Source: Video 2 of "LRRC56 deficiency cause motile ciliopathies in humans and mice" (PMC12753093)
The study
The authors study a patient with a homozygous frameshift variant in LRRC56 (c.148delG), and Lrrc56-knockout mice, to ask what this gene does in motile cilia.

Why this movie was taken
Movies 1 and 2 are cited together for high-speed video microscopy of ciliated nasal epithelial cells, comparing the patient with a normal control. Which of the two this file shows is not stated, so the genotype is unsure. Cells were brushed from the nose and filmed live with a 40x objective at 37 °C, at 500 frames per second. The image is greyscale transmitted light with no fluorescent marker; a single panel, with no label, clock or scale bar in the frames shown. The file has 2000 frames but only about 500 distinct ones, so frames appear to be repeated; playback speed relative to real time is not given.

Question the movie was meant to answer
How do the cilia on these nasal cells move, in beat pattern, range of motion and rate?

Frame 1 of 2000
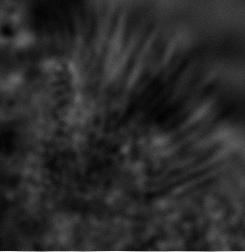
These are multiciliated cells brushed from the nasal lining, each carrying a tuft of motile cilia on its apical surface. Inside each cilium, outer and inner dynein arms use ATP to slide the nine microtubule doublets past one another, and linkages within the axoneme turn that sliding into bending. In healthy airways the result is a stiff forward stroke and a curled recovery stroke, roughly ten or more times a second near body temperature, coordinated between neighbours so that mucus is swept along. Outer arms contribute most to beat frequency and power. LRRC56 is thought, from earlier work, to help intraflagellar transport deliver preassembled outer arms into the axoneme, so its loss could leave cilia present but weak or immobile. The filming tests that, although whether this cell is the patient's or the control's is not stated.

Here the cells have grown long cilia, which fan out from the curved apical edge into the medium while the granular cell bodies lie behind. Most shafts look fairly straight and splay with the surface, with neighbours roughly parallel, so cilia have been built and none is obviously stunted. Straightness in one frame fits either stalled cilia or one phase of a beat; only later frames can show whether the dyneins are driving movement.

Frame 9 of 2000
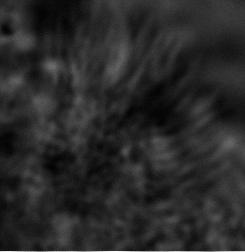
The cilia are moving rather than stalled, most likely because dynein-driven doublet sliding is bending their axonemes. In the upper part of the tuft, a bundle that was nearly straight shifts sideways toward the middle of the fan and takes on a gentle curve along its length, while shafts further round the apical edge also change position and lose their crisp parallel outlines. The cell body and the other cells of the cluster shift together by only about a fortieth of a cilium's visible length, so movement of the whole cluster adds a little but cannot explain the bending. A curve along the shaft suggests active bending more than rigid swinging, but flow from neighbouring cilia or tilting out of focus could contribute.

Only about 4 to 16 ms may have passed, depending on how frames are repeated. At a typical airway rate that is at most about a quarter of one cycle, so neither stroke phase, amplitude nor frequency can be judged. Motility alone does not identify the genotype, since inner arms can sustain some beating when outer arms are reduced.

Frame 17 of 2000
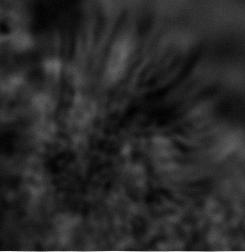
The cilia are now forming clear bends, strongest close to the cell, which strengthens the case that their own dyneins drive the motion. Next to the apical edge, shafts that ran nearly straight swing their lower parts over and curve back outward, so the proximal shaft has turned while the outer part seems to lag. The curve builds progressively over the interval. Flow from neighbours would be expected to deflect the free tips most, so a bend near the base is better explained by local doublet sliding, converted into curvature because the doublets are tethered at the basal body.

Shafts higher in the tuft arc over in the same rotational sense, suggesting neighbours are moving together, though overlap hides individual cilia. The cell body stays nearly still. A base-first bend with a trailing tip resembles an early recovery stroke in healthy airway cilia, but without a reversal neither stroke nor rate can be assigned.

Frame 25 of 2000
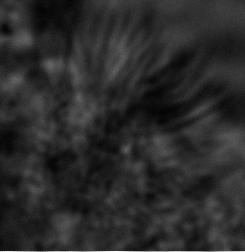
The cilia are passing from bend formation into a swing, and they do so at slightly different times along the apical edge. The strongly curved bundle midway round the edge straightens: its middle portion moves toward the center of the fan while its tips shift less, so the curve flattens without the tips sweeping far onward. The lower cilia are still strongly bent close to the cell and disordered, and are only beginning to unbend. Neighbours therefore share the same sequence with a short delay, as expected if dynein activity switches between opposing sets of doublets slightly later in the lower cilia. Hydrodynamic coupling could produce such a lag, but this short sequence does not establish a metachronal wave.

A bend near the base followed by straightening is the order expected when a recovery stroke gives way to an effective stroke in healthy airway cilia, but elastic recoil or overlapping shafts could also explain it. No cilium has visibly completed a cycle, so beat rate, full amplitude and genotype remain open.

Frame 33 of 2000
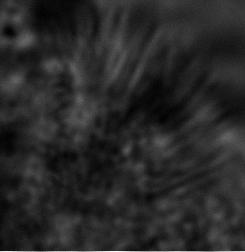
The cilia midway round the apical edge now swing as nearly straight shafts toward the upper tuft, which supports the earlier suggestion that bend formation was giving way to a swing. Their curved, outward-leaning shafts become steeper and flatten, with much of the turn occurring early in the interval. Dynein-driven sliding probably unbends the shaft and rotates it near its base, although elastic recoil could contribute.

The uppermost cilia change angle less, while cilia lower on the edge resolve into straight, roughly parallel shafts. Those lower cilia may be unbending too, or simply tilting into focus. The cell body stays almost still, so the cilia, not the whole cell, are moving.

A fairly stiff swing resembles the effective stroke of healthy airway cilia, but a straightening return stroke in stiff, abnormally beating cilia could look similar. With no full reversal followed, direction of propulsion, frequency and genotype remain unresolved.

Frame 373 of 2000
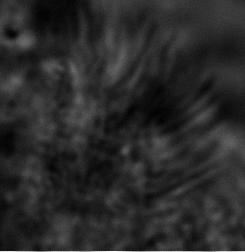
The cilia are sustaining a regular, repeating beat, so their dyneins are still cycling between opposing bends about ten beats later. Around the lower apical edge, shafts leave a nearly straight, parallel array, bow strongly along their proximal and middle parts as the array loses its order, then straighten back to almost the starting arrangement. Cilia in the upper tuft move through a smaller apparent angle. Bend shape and the spread of the tuft remain much as before, with no sign of fatigue.

The whole cell cluster also rocks as one piece, by about a twentieth of a cilium's visible length. Ciliary force on a loosely held cluster is a likely cause, although vibration of the stage would look the same.

That return supplies the reversal I was missing; the first 33 frames probably already spanned about one beat. The cycle averages 33 to 34 file frames, or about 15 beats per second if each stands for 2 ms. Counting only distinct frames at 500 per second would give an implausible rate near 60. Reported healthy nasal values run from 7 to 19 per second, while a patient lacking outer arms through DNAH5 averaged below 1 (PMC13598022). A rate near 15 would therefore argue against severe outer-arm loss, but uncertain timing and overlapping shafts leave the genotype and effective stroke direction unresolved.

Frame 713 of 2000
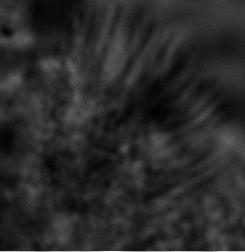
The cilia are still beating many cycles later, with a similar bend shape and range, so dynein activity in the axonemes has not visibly weakened. Along the lower apical edge, straight, parallel shafts bow near the cell and lose their alignment, then unbend into an orderly array. Unbending sweeps them toward the upper tuft in roughly a third of the cycle, and they stay nearly straight briefly before the next bend.

Neighbours do this in order: cilia midway round the edge straighten while those lower down are still strongly bent, and the lower ones follow. This strengthens the earlier suggestion of a phase lag, probably through hydrodynamic coupling, although overlapping shafts keep a metachronal wave unproven.

The lower cilia have not fully returned to their starting bend after 32 frames, as expected if the cycle lasts 33 to 34 frames, near 15 beats per second at 2 ms per frame. The stiff sweep is a candidate effective stroke; without visible fluid transport, its direction and the genotype remain open.

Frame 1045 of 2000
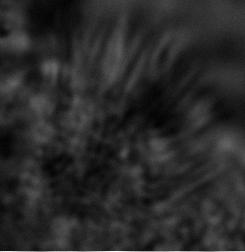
The cilia keep the same beat, so bend shape, range and coordination show no visible decline. Along the lower apical edge the shafts bow close to the cell, unbend, sweep toward the upper tuft and briefly line up as straight, parallel rods before bending again. Cilia midway round the edge straighten ahead of the lower ones, as before. The sampled frames show no return to an earlier image, so these are new beats and dynein activity has been maintained over about thirty cycles.

The cell cluster rocks by about a twentieth of a cilium's visible length during this beat. Cells well away from the tuft move with the ciliated cell, in the same direction and at the same moment, so the cluster shifts as one piece. Probably cilia push on fluid and the loosely held cluster recoils, although stage vibration is not excluded. This rocking moves the bases too, so the sweep is slightly contaminated by motion of the whole cluster.

After 32 frames the lower shafts again fall just short of their starting curve, as expected for a cycle of 33 to 34 frames. Genotype and propulsion direction remain open.

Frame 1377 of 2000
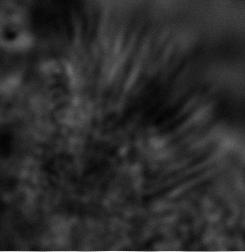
The cilia keep the same bend shape, range and order of movement, with no visible loss of dynein-driven activity about forty beats into the recording. A shaft on the edge of the upper tuft also curls sharply near its base and springs straight, so basal bending is not confined to the lower cilia. Its bend develops over about half the cycle and unwinds in about a quarter, before the shafts lie straight for the rest. That asymmetry fits a slower recovery and a faster effective stroke, but visible fluid transport is still needed to assign them.

The neighbouring rounded body at the upper edge of the cell cluster swings more than granules near the middle of the cell, so it moves on its own in addition to any shared rocking. Its own rhythm is not this tuft's: at about 31 frames per swing it has gained nearly three swings on the cilia since the start. Cilia of another cell, probably attached to or beside it, are a more likely driver than recoil from these ones.

The array nearly repeats after 32 frames, leaving the rate estimate and genotype unchanged.

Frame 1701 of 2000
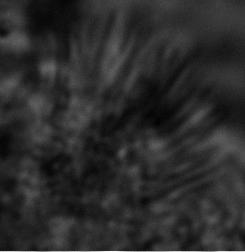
The cilia are in the same beating state as before, with an undiminished bend and sweep, so dynein-driven bending has held steady for about fifty beats. Cilia midway round the apical edge stand straight and steep, curl near their bases and tip away from the upper tuft, then become fairly straight again at a shallow angle and swing back up. The lower shafts are still curved when those above them have straightened, so the order between neighbours persists.

I overstated the asymmetry of the beat at the last note: these midway cilia take roughly half the cycle to straighten and swing back, no faster than they bent away. The quick unbending may therefore be local or distorted by overlap, which weakens timing as a guide to the effective stroke.

The midway bundle almost exactly regains its starting posture after 32 frames, supporting a regular cycle near that length. The rate in real time and the genotype remain uncertain.

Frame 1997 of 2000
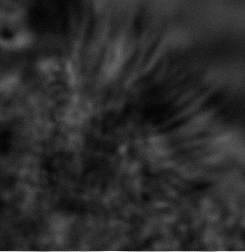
The cilia end the recording in the same repeating beat, so their dyneins have kept bending and straightening the axonemes through about sixty cycles. Along the lower apical edge, the shafts lie straight and nearly parallel for about a third of the cycle, then curve strongly near the cell and lose their alignment. By the end, cilia midway round the edge have straightened again while the lower ones are still bent and disordered. The delay is about a tenth of a cycle or less, and during bending any difference within this one beat is too brief to judge. A metachronal wave is therefore incomplete or hidden by overlap.

The whole cluster rocks strongly in this beat, by about a fifteenth of a cilium's visible length, so part of the apparent sweep belongs to the cell.

The lower shafts again fall short of their posture 32 frames earlier, which fits a cycle of 33 to 34 frames, or about 15 beats per second if each frame lasts 2 ms. These cilia are motile, bend widely and beat regularly, which argues against immotility; without the other movie's label or visible mucus transport, genotype and propulsive effectiveness stay open.

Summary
These nasal multiciliated cells turn ATP into movement. Axonemal dyneins slide tethered microtubule doublets, and each cilium bends, unbends and sweeps from the apical edge. In frames 1–33 the shafts went from straight to bent near the base and then swung toward the upper tuft. Later windows (ending at 373, 713, 1045, 1377, 1701 and 1997) show the same cycle, with similar range and cilia midway round the edge straightening slightly before the lower ones.

The tuft completes about 60 cycles at 33.4 file frames each, with little variation between cycles. No sampled frame (one in every four) repeats an earlier one, so the beating was sustained and not re-shown. If the file spans 4 s, the rate is about 15 per second. The whole cell cluster also rocks as one piece, typically by about a twentieth of a cilium's visible length, and drifts slowly. That rocking does not stay in step with this tuft, so it is not simply recoil from these cilia; other ciliated cells or stage vibration could drive it.

The kymograph crosses a rounded body beside the tuft, not the cilia. Its rhythm is its own and should not be read as this tuft's beat rate.

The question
Partly answered. The pattern is cyclic: shafts bend near the base, straighten and sweep as fairly stiff rods (1–33, 1345–1377, 1669–1701). Lower shafts swing by roughly 45–55° near the base and much less in their outer part, while the uppermost cilia change apparent angle by only a few degrees; overlap makes these approximate, and without a scale the distance swept is unknown. The rate is about 15 beats per second if each file frame represents 2 ms, within a reported healthy range of 7–19 (PMC13598022). The cilia are neither immotile nor obviously stiff. That would fit a control, but cannot exclude the patient: a person with an LRRC56 null variant had a dyskinetic beat despite dynein arms that looked intact (PMC11321045). The companion nasal movie also has moving cells but no single shared rhythm like this one, and without labels it does not settle the genotype. Effective stroke direction and mucus transport remain unseen.

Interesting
1. The rounded body swings every 31.3 frames, about 16 per second, and gains about four cycles on the tuft over the file. Its apparent swing grows after about frame 270, shrinks around 600–1050, grows again and weakens near the end. Its own motion stays nearly constant; adding it to the slightly slower rocking of the whole cluster makes the sum wax and wane about every 1000 frames. A second ciliated cell with its own pacemaking is the likely driver, which would mean neighbouring cells here are not entrained. Finding that cell's cilia in focus, with stage-fixed beads, would test this.

2. Neighbouring cilia within the tuft share one frequency but differ slightly in timing, by about a tenth of a cycle or less, in straightening and probably in bending. Hydrodynamic coupling may lock them. Confidence is low to moderate because shafts overlap. Phase maps using every frame, repeated in more viscous medium, would test it.

3. Upper-tuft cilia sweep a smaller apparent angle than lower ones. Their basal bodies may set a beat plane tilted from the image, or their axonemes may bend less. Projection seems likelier to me, with low confidence. Top-view or multi-plane filming, followed by basal-foot orientation and outer-arm dynein staining, could separate these.

